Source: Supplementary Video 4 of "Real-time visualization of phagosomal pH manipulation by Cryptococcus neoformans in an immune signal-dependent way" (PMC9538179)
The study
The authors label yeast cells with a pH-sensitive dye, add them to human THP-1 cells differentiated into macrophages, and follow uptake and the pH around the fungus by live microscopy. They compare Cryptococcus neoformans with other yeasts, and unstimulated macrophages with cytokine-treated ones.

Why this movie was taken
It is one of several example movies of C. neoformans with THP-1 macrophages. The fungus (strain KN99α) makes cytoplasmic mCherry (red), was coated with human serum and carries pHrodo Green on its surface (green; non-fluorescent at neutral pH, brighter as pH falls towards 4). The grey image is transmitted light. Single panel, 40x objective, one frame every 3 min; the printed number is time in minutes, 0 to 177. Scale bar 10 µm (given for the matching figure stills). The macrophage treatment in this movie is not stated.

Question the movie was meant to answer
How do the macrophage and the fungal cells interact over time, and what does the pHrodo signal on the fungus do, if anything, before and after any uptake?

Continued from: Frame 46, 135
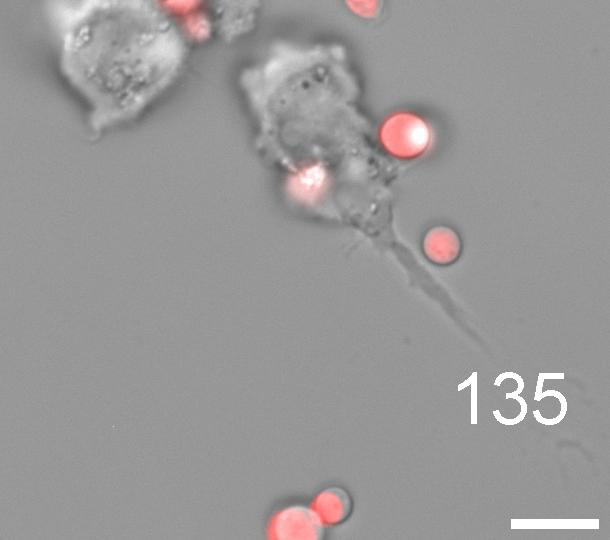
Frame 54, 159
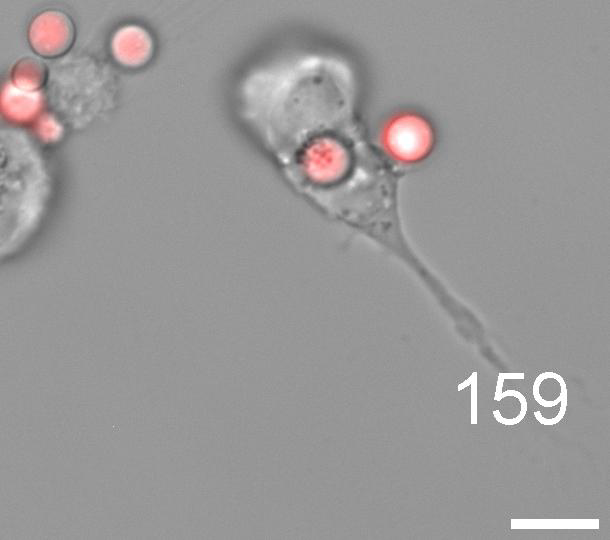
The macrophage now shows the towed yeast clearly within its outline, the strongest sign of uptake so far. Between 135 and 144 min the yeast moves only about 1.4 µm, inward from the cell edge, while its mCherry becomes much sharper and brighter. Much of the change is therefore the yeast coming down into focus, probably as the cell flattens, so entry itself may have happened earlier. It stays there, about 3 µm from its starting point at 159 min, gaining a sharp dark rim by 156–159 min. Dark cytoplasmic granules lie across its face from 141–144 min, which argues against a yeast resting on top and fits one in a phagosome, though one trapped beneath the cell could look similar. It keeps mCherry and shows no pHrodo signal, so if inside, its compartment is not detectably acidified yet.

The macrophage also stops blebbing, smooths and rounds its front, and draws its rear process thinner and slightly longer without crawling. The captured mother stays exposed at the flank.

The second macrophage moves off about 20 µm, and its yeast cluster travels with it, supporting attachment. A granular body trailing fibres follows too, perhaps its own rear. The small yeast creeps a few micrometres along the rear process until 144 min and then leaves, so any hold was loose and brief.

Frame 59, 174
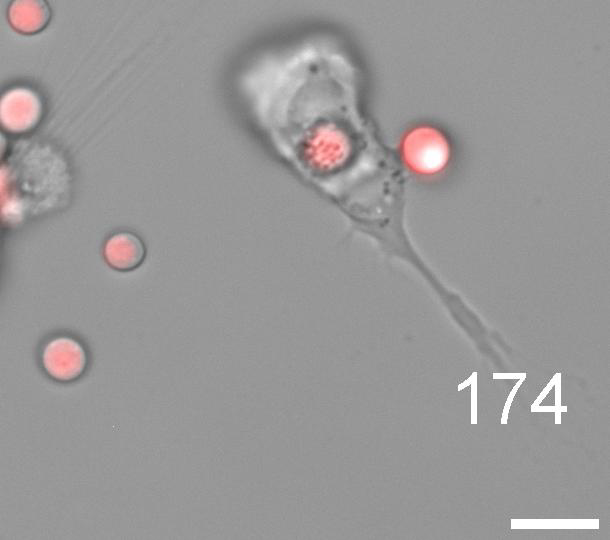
The macrophage carries the towed yeast with its cytoplasm, but that compartment still shows no sign of acidifying. The yeast and a dark vesicle near the front both shift about 1.5 µm forward, so the yeast moves as though embedded in the cell. This modestly strengthens uptake. Its mCherry becomes mottled again as dark host granules spread across its face, which argues against a yeast on top. At least 30 min after it became clearly visible within the cell outline, pHrodo remains undetectable. An immature, leaky or neutral phagosome, or incomplete sealing, could all explain this.

The captured mother swings about 2.5 µm outward and rearward, yet stays beside a small spur of the flank while free yeasts travel much faster. She is probably still tethered, not engulfed.

The second macrophage leaves, and its granular body follows by about 11 µm, trailing straight retraction fibres that support the rear-end reading. One neighbouring yeast appears to break away after 165 min, so not every yeast near it was firmly attached.

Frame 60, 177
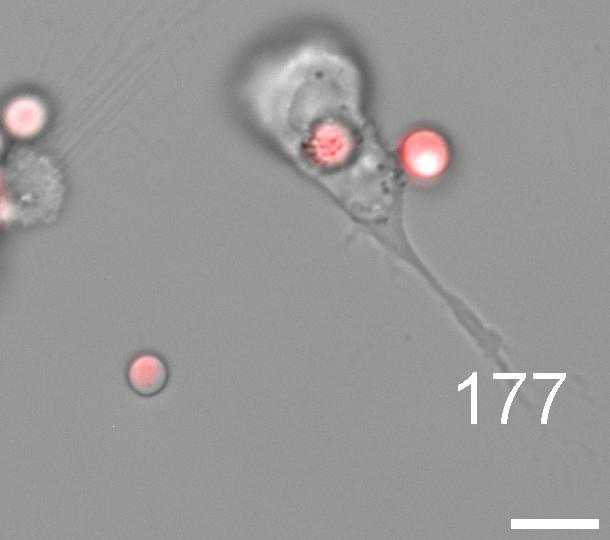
The macrophage ends the movie apparently holding one yeast inside and another at its surface, with no detectable acidification around either. The towed yeast stays well within the cell outline, shifting only about 0.4 µm and keeping its dark rim, overlying granules and mottled mCherry. A dark vesicle near the front moves slightly less than 1 µm in a different direction, so the shared movement I used at 174 min to support uptake does not continue. A phagosome remains the best reading, but a sealed one is unproven. The yeast has been clearly visible within the outline for 33 min, and up to 135 min have passed since membrane first encircled it in this plane. Over either span, the absence of pHrodo signal fits delayed or blocked maturation, a leaky compartment or incomplete sealing; these frames cannot separate them.

The captured mother moves about 0.4 µm while free yeasts shift roughly 10 µm or more or leave view, supporting tethering without engulfment. The macrophage barely moves, its rear process still extended. The second macrophage's probable rear creeps away less than 1 µm, with one yeast still beside it.

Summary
A macrophage normally binds a serum-coated yeast through surface receptors, wraps it in actin-driven membrane and acidifies the sealed phagosome. Here binding was early and durable and one yeast was probably taken up, but no acidification was detected. From 0 to 36 min the macrophage crawled with one yeast adhering to its rear. Membrane curved around that yeast at 39 min and encircled it at 42–45 min, and at 48–51 min it lay within the cell outline. It then rose out of focus, and by 57 min it lay beyond the in-focus cell edge. Until about 132 min it stayed blurred and often hidden at the flank, beneath or beside a bright bulge, while the cell repeatedly rounded and blebbed, so whether it was enclosed cannot be read. Between 135 and 144 min it came into focus inside the outline, with host granules across its face, and stayed there to 177 min, which best fits a yeast inside the cell. A budded yeast arriving near 39 min remained tethered to the opposite flank throughout. A second macrophage touched the first briefly around 123 min. The yeasts kept their mCherry.

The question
The movie answers the question partly. The interaction is prolonged: adhesion and towing (0–36 min), an apparent engulfment (39–51 min), more than an hour in which enclosure cannot be judged, then a yeast probably inside (144–177 min). The second captured yeast never becomes visibly enclosed. I detect no pHrodo signal at any stage, so no drop in pH is shown, either for the 33 min the yeast is clearly within the outline or for the more than two hours after membrane first encircled it. In the companion behavior 1 movie of C. neoformans (Video 2), the pHrodo signal becomes plain about 9 min after a yeast lies within a macrophage, while yeasts outside stay dark. The assay can therefore report acid. No yeast shows signal here, so whether this particular yeast carried responsive dye is unchecked. The simplest biological reading is a phagosome that did not acidify; an unsealed or leaky one is not excluded.

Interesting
First, two histories fit the towed yeast. It may have been enclosed at 42–48 min and carried in a raised part of the cell, which would mean some two hours without acidification. Or the first cup may have reopened before sealing, perhaps because capsule or sparse opsonin weakened engagement, with entry by 144 min. The blurred frames do not decide. Confocal stacks with membrane and actin reporters, plus an antibody that reaches only external yeast, would. If it was sealed early, urease alone is an unlikely cause: it raised phagolysosomal pH by only about 0.4 units on average in other work (PMC6021110). A membrane-damage reporter and a V-ATPase marker would separate leakage from failed maturation.

Second, the budded yeast stays tethered for over two hours without uptake while free yeasts sweep past. Shape, size or weak receptor clustering could stall the cup. Tethering is fairly certain; the reason is a guess. Compare budded with unbudded cells of matched size and opsonin.

Third, the macrophage stops crawling when membrane wraps the yeast (39–45 min), and its blebbing ceases as the yeast comes into focus inside (135–159 min). Engulfment may compete with migration for actin and membrane. Confidence is low from one cell. Track many cells with LifeAct and a myosin reporter, with and without yeast.

